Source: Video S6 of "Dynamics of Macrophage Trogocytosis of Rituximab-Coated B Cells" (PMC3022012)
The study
The authors put antibody-coated Ramos cells (a human B lymphoma line, about 12 µm across) onto RAW264.7 cells (an adherent mouse macrophage line with Fc receptors) and use live microscopy and flow cytometry to study trogocytosis, the removal of surface molecules from one cell by another.

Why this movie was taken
It looks at a late stage of the co-culture, from 1 to 1.5 h after the Ramos cells were added. Before mixing, the Ramos cells were coated with rituximab, an antibody against the B-cell surface protein CD20, tagged with Alexa Fluor 488 (green). Green therefore reports the antibody, wherever it is. Grey is the transmitted-light image. No inhibitor is mentioned for this movie. Single panel, cells on cover glass on a 37°C stage, one frame every 30 s for 30 min (60 frames). Red scale bar 10 µm. No cell labels or clock are printed. The dye can photobleach, so brightness alone should be read with care.

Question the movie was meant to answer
Where is the labelled antibody at this stage, and how, if at all, does its position change over time?

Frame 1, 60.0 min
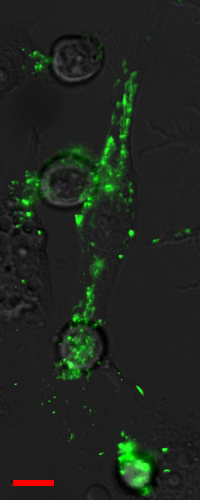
Two cell types are meeting here: round, loosely held Ramos B cells and flat, adherent RAW264.7 macrophages. Rituximab binds CD20 on the B cell through its Fab arms, leaving its Fc tail for the macrophage's Fcγ receptors. From other work, receptor engagement gathers antibody and CD20 at the contact, where the macrophage can pull them off with bits of membrane (trogocytosis) or swallow the whole target (phagocytosis). The movie asks where the antibody sits after an hour and whether it still moves.

By now much of the rituximab appears to have passed to the macrophages. Puncta and short streaks fill the elongated macrophage, reaching far along its processes beyond its contacts with B cells, as expected for torn-off membrane or endocytic vesicles; this view cannot separate surface from internal antibody. The B cell wedged between this macrophage and a vacuolated neighbour is intact and not engulfed, with only faint, patchy antibody left around its rim and bright clusters where it touches each one. Another B cell is nearly bare except beside its contact. Removal is uneven, though: the B cell at the macrophage's other end is covered in puncta, and a smaller, intensely labelled cell nearby may be dying or partly engulfed.

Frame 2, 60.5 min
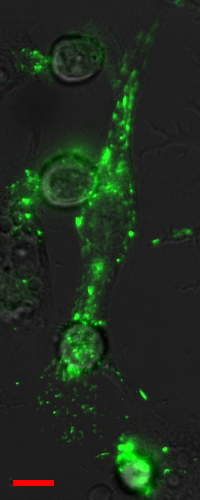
The macrophage is rearranging the antibody it already holds, while the B cells stay put. Within 30 s, the puncta in its long process and beside the wedged B cell have changed pattern: a long streak next to the contact is now a compact cluster, and the bright spot deeper in the cell body has become several smaller ones. Such rapid change fits vesicles carried along microtubules, though individual puncta cannot be matched across so long a gap. The patch at the macrophage's edge below the contact barely moves, so mobility is not uniform; it may be tethered at the surface.

Antibody at the wedged B cell's contact now forms a more continuous arc, but the cell is neither pulled in nor visibly stripped further. Fainter puncta also appear near the process tip and beyond the lower B cell, probably in thin macrophage extensions. A slight focus shift, suggested by the wider haze, could explain both the arc and these puncta, so neither shows new transfer.

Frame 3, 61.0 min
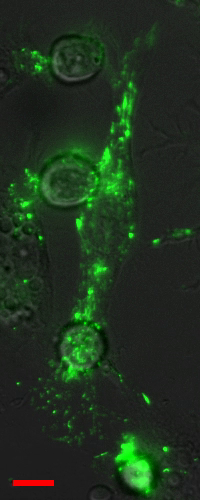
The macrophage keeps reshuffling its antibody while contact with the wedged B cell holds without visible engulfment. The near-continuous arc at that contact has broken back into separate puncta, so it was not a lasting build-up of rituximab. Small patches shifting in a ruffled membrane, or a change in focus, could explain both appearances, and neither shows a bite being taken.

Just inside the macrophage, signal has gathered into a broader patch between the contact and the dim, probably nuclear, region. This may be endosomes collecting beside the nucleus, though antibody on overlying membrane would look similar. The large cluster beside the contact only tapers slightly, while smaller puncta in the process rearrange along its length, consistent with small carriers being more mobile than large aggregates.

The scattered puncta beyond the lower B cell persist in a changed arrangement, which strengthens the case for a thin, antibody-bearing macrophage extension there.

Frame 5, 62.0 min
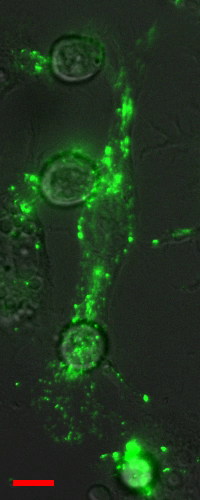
The macrophages are sorting the antibody they hold into more discrete packets, some splitting and others gathering, while the B cells stay in place and intact. The large cluster beside the wedged B cell narrows, then becomes two compact bodies. The patch at the macrophage's edge below it stretches into a short chain of puncta, its leading spot about 3.5 µm farther from the contact. That edge patch is therefore not fixed, as I suggested earlier; its pieces stay along the margin, so it may be a membrane fold or tubule breaking up as it is drawn along. In the long process the bright streaks shift about 2 µm inward and the faintest outer puncta vanish, a first sign of antibody leaving the process tip.

Meanwhile the diffuse patch near the nucleus condenses into brighter clumps, and puncta on the vacuolated neighbour draw together. Endosomes docking or fusing could do this, though so could surface patches coalescing, or a change in focus.

A fine labelled strand now seems to link the wedged B cell's rim to the macrophage's cluster. It could be a membrane tether, but no fragment is seen detaching. Beyond the lower B cell, a labelled rod about 3 µm long shortens into a compact spot, as a tubule or stretched tether might when tension is released. Beside the intensely labelled cell, a small round body separates and persists, perhaps a bleb or a torn-off fragment.

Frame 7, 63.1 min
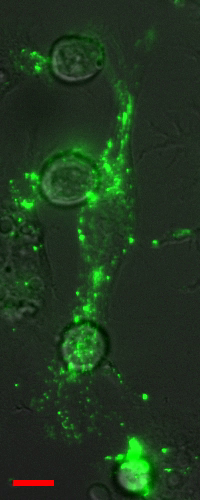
The macrophage is redistributing antibody around its contact with the wedged B cell, gathering it at one corner while the rest of the contact thins. Small puncta at the corner nearest the macrophage's cell body merge stepwise into one bright cluster, while antibody across the middle of the contact becomes sparser. Patches of receptor-bound rituximab may be drawn together there by actin, perhaps ahead of uptake, but a fold of macrophage membrane moving into focus would look similar. The B cell keeps its outline, and no fragment is seen leaving. The fine strand I noted is no longer distinct, so it was not a lasting tether.

Antibody also keeps leaving the outer end of the long process: the limit of clear signal draws about 5 µm inward within the minute, and the streaks behind it move the same way while thinning into nearly parallel rows of puncta. Carriers running inward along microtubules, or membrane folds drawn toward the cell body, could do this. The chain at the macrophage's edge now holds its place, so mobility remains uneven.

On the intensely labelled cell, bright lobes now cover the side bearing the small round body, suggesting blebbing or rearranging membrane rather than a released fragment.

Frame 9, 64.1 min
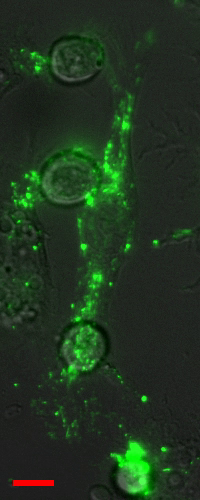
The macrophage is now drawing antibody along in a more directed way. Rituximab keeps clearing from the outer few micrometres of its long process, mostly in the first 30 s, while the scattered puncta beside the wedged B cell gather into one broad mass. Inward transport toward the cell body would explain both, though the tip may also have left focus.

At the macrophage's margin, two chain puncta become one bright spot, which slides about 2 µm away from the contact in the minute, trailing a thin strand. A spot on the opposite margin shifts about 1.5 µm the same way, so the chain no longer holds its place. Paired movement this slow, about 0.04 µm/s, probably reflects actin-driven membrane flow or reshaping of the cell; in other work, motors carry phagosomes along microtubules at about 0.2–1.5 µm/s [PMC11130734], but pauses between frames could hide that.

The corner cluster stays at the contact without visible uptake, and the vacuolated neighbour's lower clump splits apart. Puncta on the lower B cell look more clumped, perhaps from clustering of antibody-bound CD20 or from focus.

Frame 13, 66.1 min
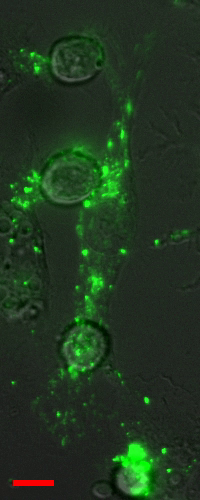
The macrophage now seems to be taking in the antibody gathered at the corner of its contact with the wedged B cell. Over two minutes that cluster rounds up from an irregular patch on the rim into a smaller, compact body about 1 µm toward the macrophage, leaving only faint puncta behind. This is the best candidate so far for a bite or late endocytic step, but the cluster may already have been macrophage membrane curling away, and the B cell's outline is unchanged.

In the long process, a bright streak moves inward about 3 µm within the last minute while a spot nearer the B cell holds its place. Selective transport of carriers fits this better than whole-process retraction. The broad mass beside the contact loosens into fine streaks and puncta, so the earlier gathering was not lasting.

The paired margin spots continue their slow shift away from the contact, supporting membrane flow or reshaping. Weaker signal on the lower B cell could be focus or bleaching.

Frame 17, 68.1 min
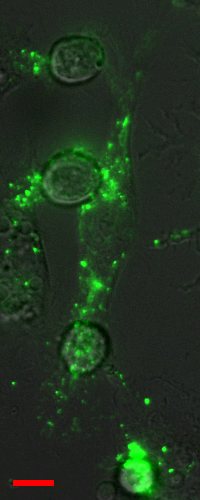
The macrophage carries antibody along its margins past the nucleus in a stop-and-go way, while contact with the wedged B cell persists. A diffuse patch at the edge beside the nucleus condenses into a spot that closes on the lower margin spot and probably merges with it. That lower spot moves about 2.5 µm away from the contact, nearly half of it in the last 30 s; the opposite spot hardly shifts until it jumps a similar distance, apparently leaving a fragment behind. This uneven timing leaves room for carriers that pause and run, or for a sudden change in cell shape. Yet the broad antibody patch lying past the nucleus also creeps about 1 µm toward the lower B cell, so the direction is shared even though the pace is not.

The compact body I proposed as a bite spreads along the macrophage's edge and partly breaks up, without moving deeper, so surface membrane folding now looks at least as likely as uptake.

In the long process, the bright streak moves inward, then signal reappears farther out, suggesting two-way traffic rather than steady clearance. Fewer puncta remain in the extension beyond the lower B cell, from withdrawal, focus or bleaching.

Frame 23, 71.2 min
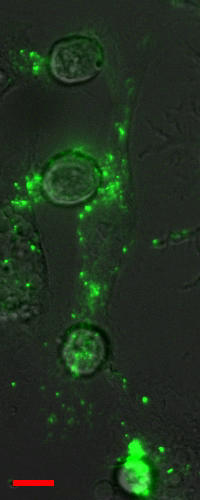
The macrophage moves antibody in opposite directions along its two margins, so separate local movements explain this traffic better than one uniform flow. On the margin nearest the vacuolated cell, the lower spot dims and creeps about 2.5 µm away from the wedged B cell's contact, and the broad patch past the nucleus creeps 1–1.5 µm the same way. On the opposite margin, the spot runs back toward the contact by about 5 µm over two minutes, then stops, and a fainter punctum several micrometres behind it travels a similar distance alongside. Two packets reversing together suggests that one stretch of membrane or one microtubule track carried both. It counts against my idea of paired flow on both margins, but not against a flow local to one.

Diffuse signal beside the nucleus condenses into a new margin spot, and the corner body splits in two, but neither half moves deeper, so uptake there remains unproven. In the long process, the bright streak moves inward 2–3 µm, mostly at once, then stalls.

The vacuolated neighbour also moves a punctum out and partly back beside a vacuole. The wedged B cell stays intact, while the lower B cell and the macrophage's nucleus begin to creep together, by less than 1 µm, away from it. Puncta thin out around the lower B cell's contact, but bleaching or focus could explain that.

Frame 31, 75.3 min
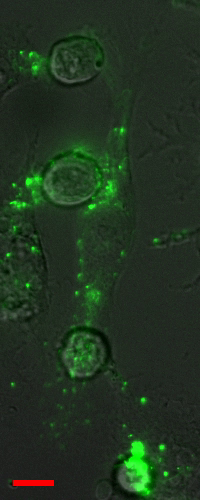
The macrophage pulls its antibody into tighter groups around the wedged B cell, and the corner body I once proposed as a bite now counts further against uptake. Its two halves move apart: the smaller slips nearly 1 µm along the margin and fades within about three minutes, while the brighter one slides about 1 µm back toward the main contact mass instead of deeper. A mobile patch in surface membrane explains this better than a committed endosome, although early endosomes can also move back.

Along the margin beside the nucleus, puncta blur into faint patches, then sharpen into three spaced spots. Membrane folding and beading could do this, as could carriers passing through focus. The spot on the opposite margin stays near its place after its earlier run, and the streak in the long process remains stalled and dimmer, fitting intermittent transport. By contrast, the broad patch past the nucleus keeps creeping 1–2 µm toward the lower B cell, which itself shifts nearly 1 µm ahead of it.

Beside the contact, scattered puncta thin and the remainder condenses, while the wedged B cell stays intact. The intensely labelled cell's outer lobe rounds up above a narrower neck, consistent with blebbing.

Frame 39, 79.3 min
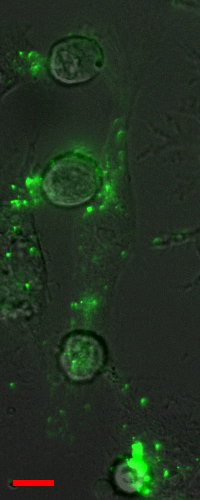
The macrophage gathers antibody from its sides into the cluster near the lower B cell, so sorting continues without a visible new bite. The largest of the three margin spots creeps about 1 µm in two minutes, then travels roughly 4 µm in the next two, joining smaller puncta in a row against that cluster. A faint spot on the opposite side runs a similar distance the same way between 77.8 and 78.8 min, while the brighter spot above it stays put. The cluster itself creeps about 2 µm toward the lower B cell. The similar timing and common direction partly revive shared movement: regional actin-driven contraction or membrane flow could do it, as could carriers converging along microtubules. The lower B cell and the macrophage's nucleus shift together by nearly 1 µm the same way, so part of this is the whole cell body moving.

Beside the wedged B cell, puncta spread briefly, then thin, probably through dispersal, focus or bleaching. The corner body becomes a compact spot about 1 µm farther from the rim, reversing its last drift, but stays at the macrophage's edge; uptake remains unproven. In the long process, puncta turn into curved outlines, perhaps membrane folds, larger vesicles or a focus change. The B cells remain intact.

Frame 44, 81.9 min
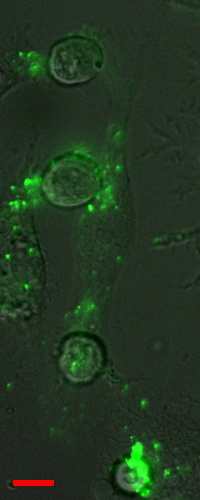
The macrophage keeps moving antibody locally in short runs, but still shows no new bite. In its long process, a small curved punctum holds for about a minute, then vanishes just as a fainter spot some 2.5 µm farther inward brightens. It may have run inward and joined that spot, but no frame catches it on the way, so fading of one and brightening of the other could look the same. The curved outlines farther out persist and only creep, which makes a brief focus change less likely and favours membrane folds or large vesicles.

On the margin facing away from the vacuolated cell, the long-parked spot creeps about 2.5 µm toward the lower B cell, then partly backs up. The row of puncta gathered there softens into a haze, and its end becomes a faint arc shifted toward that B cell, perhaps a reshaping membrane edge. That gathering was therefore not lasting. The lower B cell and the macrophage's nucleus keep shifting slowly in the same direction.

Beside the wedged B cell, antibody condenses, then loosens again. The corner spot stays compact and in place, so uptake remains unproven. The B cells remain intact, and the vacuolated neighbour's puncta barely move.

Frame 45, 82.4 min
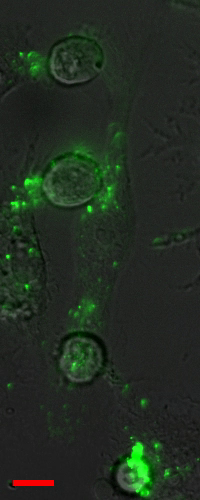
The macrophage keeps shifting individual packets of antibody toward the lower B cell while its contact with the wedged B cell stays stable. The spot on the margin facing away from the vacuolated cell resumes its course, moving about 1.5 µm in 30 s, so its recent backing up was a pause rather than a return. A fainter punctum in the cell body shifts roughly 2 µm the same way, if it is the same one. Pausing carriers or local membrane flow still fit equally well.

Next to the lower B cell, the faint arc gives way to separate puncta, as a membrane edge might when it folds or beads; this weakens the idea of a lasting reshaped edge. Haze drops across the field, background included, so the weaker diffuse signal is not evidence of antibody loss.

The corner spot and the vacuolated neighbour's puncta hold their places, and the B cells remain intact, so no new bite is visible.

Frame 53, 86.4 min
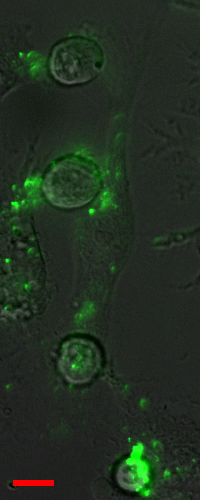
The macrophage consolidates its antibody beside both B cells, and its traffic between them slows. Near the lower B cell, separate puncta persist beside a hazy patch until about 84.9 min. By 85.9 min most are gone from the side, and a single elongated patch points toward that B cell, still a few micrometres short of it. Endosomes converging or surface patches coalescing could both do this. The patch's long creep toward that cell slows to about half its earlier pace. Beside the wedged B cell, scattered puncta likewise give way to a denser, softer mass.

The long-tracked margin spot now only creeps, about 1 µm in four minutes after its 1.5 µm run, which supports intermittent movement. The corner body rounds up and shifts nearly 1 µm away from the B cell's rim, mostly in the first 90 s, then stays at the macrophage's edge. That fits a membrane fold compacting or early uptake, but still not passage deeper inside.

Puncta fade in the long process and beyond the lower B cell; since they also blur there, focus or bleaching may explain the loss. The B cells remain intact.

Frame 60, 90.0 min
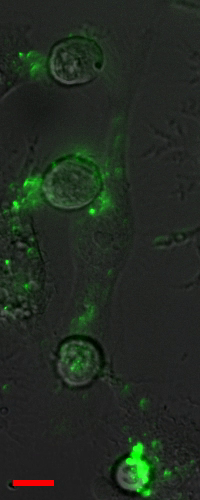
The macrophage's antibody traffic nearly settles as the movie ends, with no new bite visible. The margin spot creeps about 1 µm toward the lower B cell, mostly in the first minute or two, then stalls and dims. The corner body stays put beside the wedged B cell for the whole interval, so the previous small shift led to no visible deeper uptake. Near the lower B cell, the elongated patch loosens into uneven streaks, so that consolidation was not lasting. The curved outlines in the long process soften while the nuclear outline sharpens, so a focus change could explain their fading.

In the vacuolated neighbour, rituximab keeps outlining a round, vacuole-sized body, which suggests antibody in or around an internal compartment, though an optical section would be needed to confirm it.

Over the half hour, antibody in the elongated macrophage has drifted one way: inward from the process tip, past the nucleus, and toward the lower B cell. The broad patch past the nucleus travelled about 11 µm, some 7–8 µm more than the nucleus itself, while individual packets paused or reversed around this trend. The B cells in contact remain unengulfed, and some keep labelled puncta. Most visible change is therefore redistribution of antibody probably acquired earlier; small ongoing transfers cannot be excluded.

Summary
Rituximab binds CD20 on Ramos B cells and leaves its Fc tail for macrophage Fcγ receptors. From other work, this lets macrophages tear off antibody, CD20 and membrane. By 60 min much of the antibody already lies with the macrophages: in the elongated cell's long process, along its margins and at its B-cell contacts. The wedged B cell has only a patchy rim, while the lower B cell keeps many puncta.

From about 61 to 69 min antibody leaves the outer process, its limit of clear signal drawing well over 10 µm inward, although the process itself remains visible. Over the same minutes a margin spot slides about 11 µm past the nucleus. The broad patch beyond the nucleus creeps about 11 µm toward the lower B cell over the half hour, at 0.5–0.7 µm/min early and about 0.15 µm/min at the end. Around this trend, packets merge, split, pause and sometimes run back by up to 5 µm. The macrophage's nucleus and the lower B cell shift together by about 3.5–4 µm the same way, so the patch gains some 7–8 µm on the nucleus. No clear bite or complete engulfment of a contacting B cell was seen.

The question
The movie largely answers this. At 60.0 min antibody is concentrated in macrophage regions near B-cell contacts and along the long process, with variable amounts left on B cells. Its position changes: in the elongated macrophage it moves from the process tip toward the cell body and on toward the lower B cell, quickly at first and nearly settling by 90.0 min. Individual packets are stop-and-go, and one pair reverses between 69 and 71 min. In the vacuolated neighbour, and at its contact with the wedged B cell, antibody rearranges with little net travel. Signal there falls by only about a fifth from 61 min while the outer process loses over four-fifths, so bleaching alone cannot explain the clearing, though focus may add to it. The movie cannot separate surface from internal antibody, prove where each packet came from, or measure loss.

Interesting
1. The drift is slow and shared, at most about 1–2 µm/min when sustained, whereas motor-driven phagosomes run at about 0.2–1.5 µm/s [PMC11130734]. Cross-linked antibody on the surface may ride a cortical actin flow, or the contents may be carried as the cell body advances. The drift is clear, its cause a guess. An actin marker, a surface quench of the dye, and actin or microtubule inhibition would separate these.

2. The intensely labelled cell carries uneven label from the start; signal spreads over most of it at about 62–63 min, then a bare sector opens by 66 min and stays. It may be capping, blebbing or rotating. The change is fairly clear, its cause uncertain. A membrane dye, annexin V and optical sections would help.

3. The wedged B cell has antibody clusters facing two macrophages throughout, so one target may feed both. The shared contacts are fairly certain, dual transfer less so. Differently labelled macrophages and a B-cell membrane dye, followed from first contact, would test it.

4. The lower B cell loses most of the clump on its side away from the elongated macrophage by about 71 min, before most of its own shift. It then moves in step with the macrophage's nucleus rather than away from it, so the macrophage may be pushing or carrying it. The joint shift is clear, the mechanism a guess. Labelled macrophage membrane, z-stacks and actin inhibition would test this.

